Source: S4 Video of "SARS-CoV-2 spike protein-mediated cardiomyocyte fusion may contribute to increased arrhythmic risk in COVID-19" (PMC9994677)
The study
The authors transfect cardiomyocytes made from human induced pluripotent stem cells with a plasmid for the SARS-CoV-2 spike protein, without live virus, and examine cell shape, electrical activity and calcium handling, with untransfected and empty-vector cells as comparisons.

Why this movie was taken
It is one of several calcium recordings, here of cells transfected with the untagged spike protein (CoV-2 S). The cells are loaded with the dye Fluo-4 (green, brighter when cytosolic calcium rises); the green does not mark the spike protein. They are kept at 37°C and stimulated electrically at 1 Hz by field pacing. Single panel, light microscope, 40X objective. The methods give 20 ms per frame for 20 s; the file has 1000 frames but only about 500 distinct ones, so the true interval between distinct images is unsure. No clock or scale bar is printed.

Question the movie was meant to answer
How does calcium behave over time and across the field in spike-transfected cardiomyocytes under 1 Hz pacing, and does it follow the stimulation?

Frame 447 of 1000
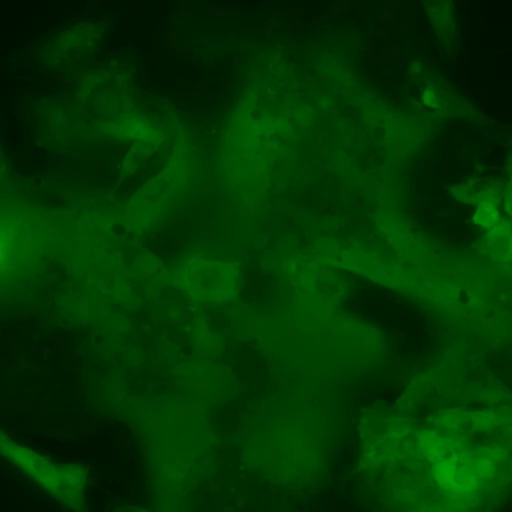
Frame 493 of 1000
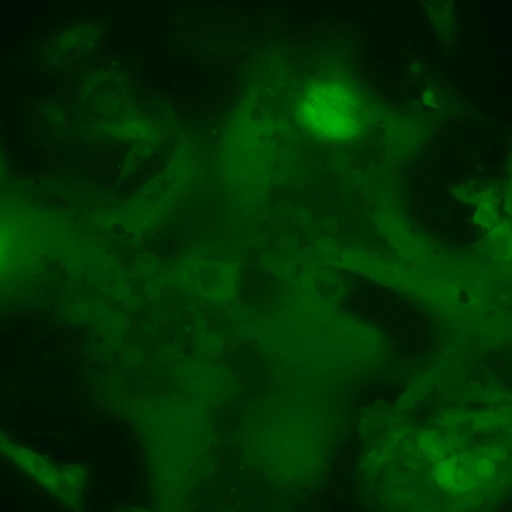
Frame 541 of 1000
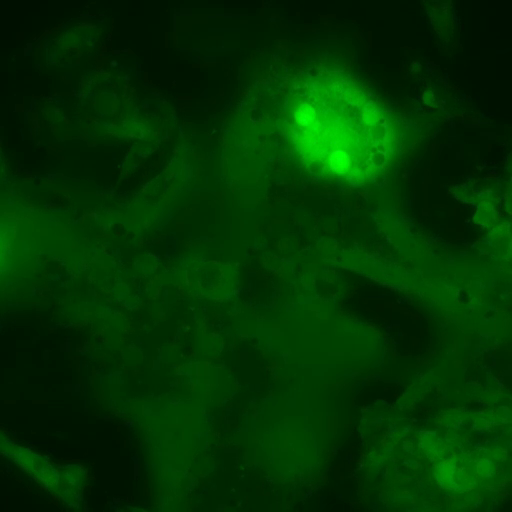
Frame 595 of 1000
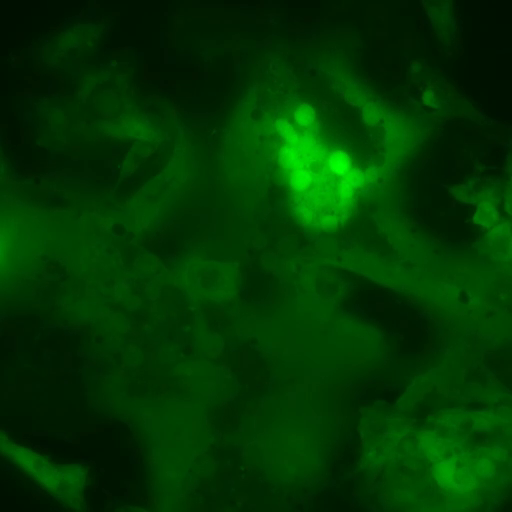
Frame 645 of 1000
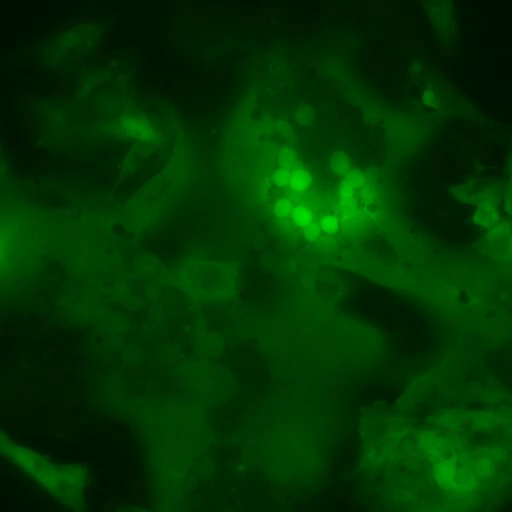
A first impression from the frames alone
One continuous calcium wave crosses more than ten nucleus-like bodies, pointing to a functional syncytium. Seen: the wave grows from one spot and crosses the territory with no visible pause between rounded bodies, while stopping at the outer border. About a dozen bodies form a ring or horseshoe by 628-656, and more appear below by 685. Established: slow calcium waves usually stall or weaken at cell borders, and spike can fuse iPSC-derived cardiomyocytes. Inference: this is one shared cytoplasm, so the wave works as a live map of a fused cell. Tightly coupled or stacked cells, or cells with several nuclei for other reasons, remain possible.

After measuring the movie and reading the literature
Slow calcium wave sweeps a many-nucleus territory
In heart cells carrying the coronavirus spike protein, one slow calcium wave sweeps a patch holding about 14 nucleus-like bodies, as expected if they share one fused cell; the source paper already reports such waves crossing fused cells.

What could not be tested comes first. There is no membrane stain, DNA stain or dye-transfer test, and no movie shows a slow wave meeting a known cell border. Shared cytoplasm is therefore inferred.

The wave itself is real. After ordinary paced beats in the upper central sheet, calcium rises at one spot near frame 455 and spreads for about 3.5 s, clearing by about frame 715. The pacing period fixes the clock at 20 ms per frame. The rest of the field follows the 1 Hz stimulus meanwhile.

The front moves at a median of 39 px/s, and the result barely depends on threshold. Along the central axis it does not stop. Off axis it slows up to about four-fold for short stretches, mostly at a waist. 'No visible pause' is right for the main path and too strong for the whole territory.

I counted 14 round, nearly touching bodies in the swept area. Calcium falls later than in the surroundings in 14 of 14 and rises later in 13 of 14, leaving bright discs behind the wave. Nuclei are expected to behave this way. The spacing, about one body width, makes one cell per body unlikely. The simplest account is a calcium wave in one fused, multinucleated cardiomyocyte. Smaller paced transients afterwards fit a depleted store, but the source of the calcium is untested.

The event repeats in S5, so 2 of 3 spike movies show it and 0 of 2 control movies do. These are examples chosen by the authors and give no frequency. Nuclear timing in S5 is weaker, 18 of 29 rising later and 23 of 29 falling later, with heavy saturation.

Other results also limit the claim. Slow calcium waves can cross coupled cardiomyocytes, as an opened paper shows in rat cells. And four similar bodies just outside the lower edge were not entered; their faint light equals scatter at that distance. The edge may be a membrane, or the wave may have died inside a larger fused cell. The wave is thus no proven outline of the syncytium.

The paper already makes the central claim: calcium tsunamis begin in one area and move slowly throughout the syncytia, with stills, traces, and loss when fusion is blocked. Its definition of a syncytium is the nuclear cluster. What remains is detail from one event: speed, waist slowing, timing in 14 bodies, and the stopping point. The finding is sound but already in the source paper.

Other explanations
1. Coupled separate cells passing a slow wave (about 12%). For: waist slowing; PMC7771078 shows slow waves do pass between connected rat cardiomyocytes, sequentially, at 4-7 um/s after ablation, so slow spread alone does not prove fusion. Against: body spacing equals about one body width, and speed on the axis is near constant across them; no such wave in S1 or S2. 2. Two stacked or partly joined cells giving two lobes (about 5%; may coexist with fusion). For: waist near y 170-190 with slowing at frames 541-569. Against: the front crosses the middle; the paced beat at about 543 confounds the timing. 3. Several nuclei without fusion, or bodies that are not nuclei (about 2%). For: no DNA stain. Against: clustered DAPI nuclei in spike cells; syncytia in 25% of spike cells versus about 1% of controls. 4. Imaging artefact (under 1%). Against: regular pacing elsewhere throughout, phase-matched baseline, 12 of 14 bodies unsaturated.

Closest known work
PMC9994677 (opened; the source): same movies and same claim that the wave crosses the syncytium; left as new are only front speed, waist slowing, nuclear timing (14 bodies) and the unentered bodies. PMC8610601 (opened by passages): infection and spike fusion of hiPSC-CMs with central nuclear clusters; no calcium waves in the passages read. PMC7771078 (opened by passages): slow calcium waves through gap junctions between rat cardiomyocytes after ablating one cell; similar slow spread, but separate cells, injury trigger and gradual loss with distance. PMC13754233 (abstract only): model of calcium waves in single ventricular myocytes; not fused cells.

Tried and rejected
Pauses by rays, isochrones and kymograph: none on the axis, slow stretches off axis. Pacing speeding the front: growth peaked after the beat at 493 but not clearly after 543; too few beats. First slow-event map flagged the mock movie (16,604 px); its declining transients explain this, and the diastolic-rise measure gave 0 px. The first S5 region was cut off at the top; redone in full with nearly the same speed. Nuclear lag in S5: weaker than in S4, 18 and 23 of 29. Faint light in outside bodies as weak entry of the wave: rejected, equal to scatter at the same distance. Detector also picks edges and cells outside, so the count is approximate. Searches found no other paper on calcium waves in spike-fused cardiomyocytes.

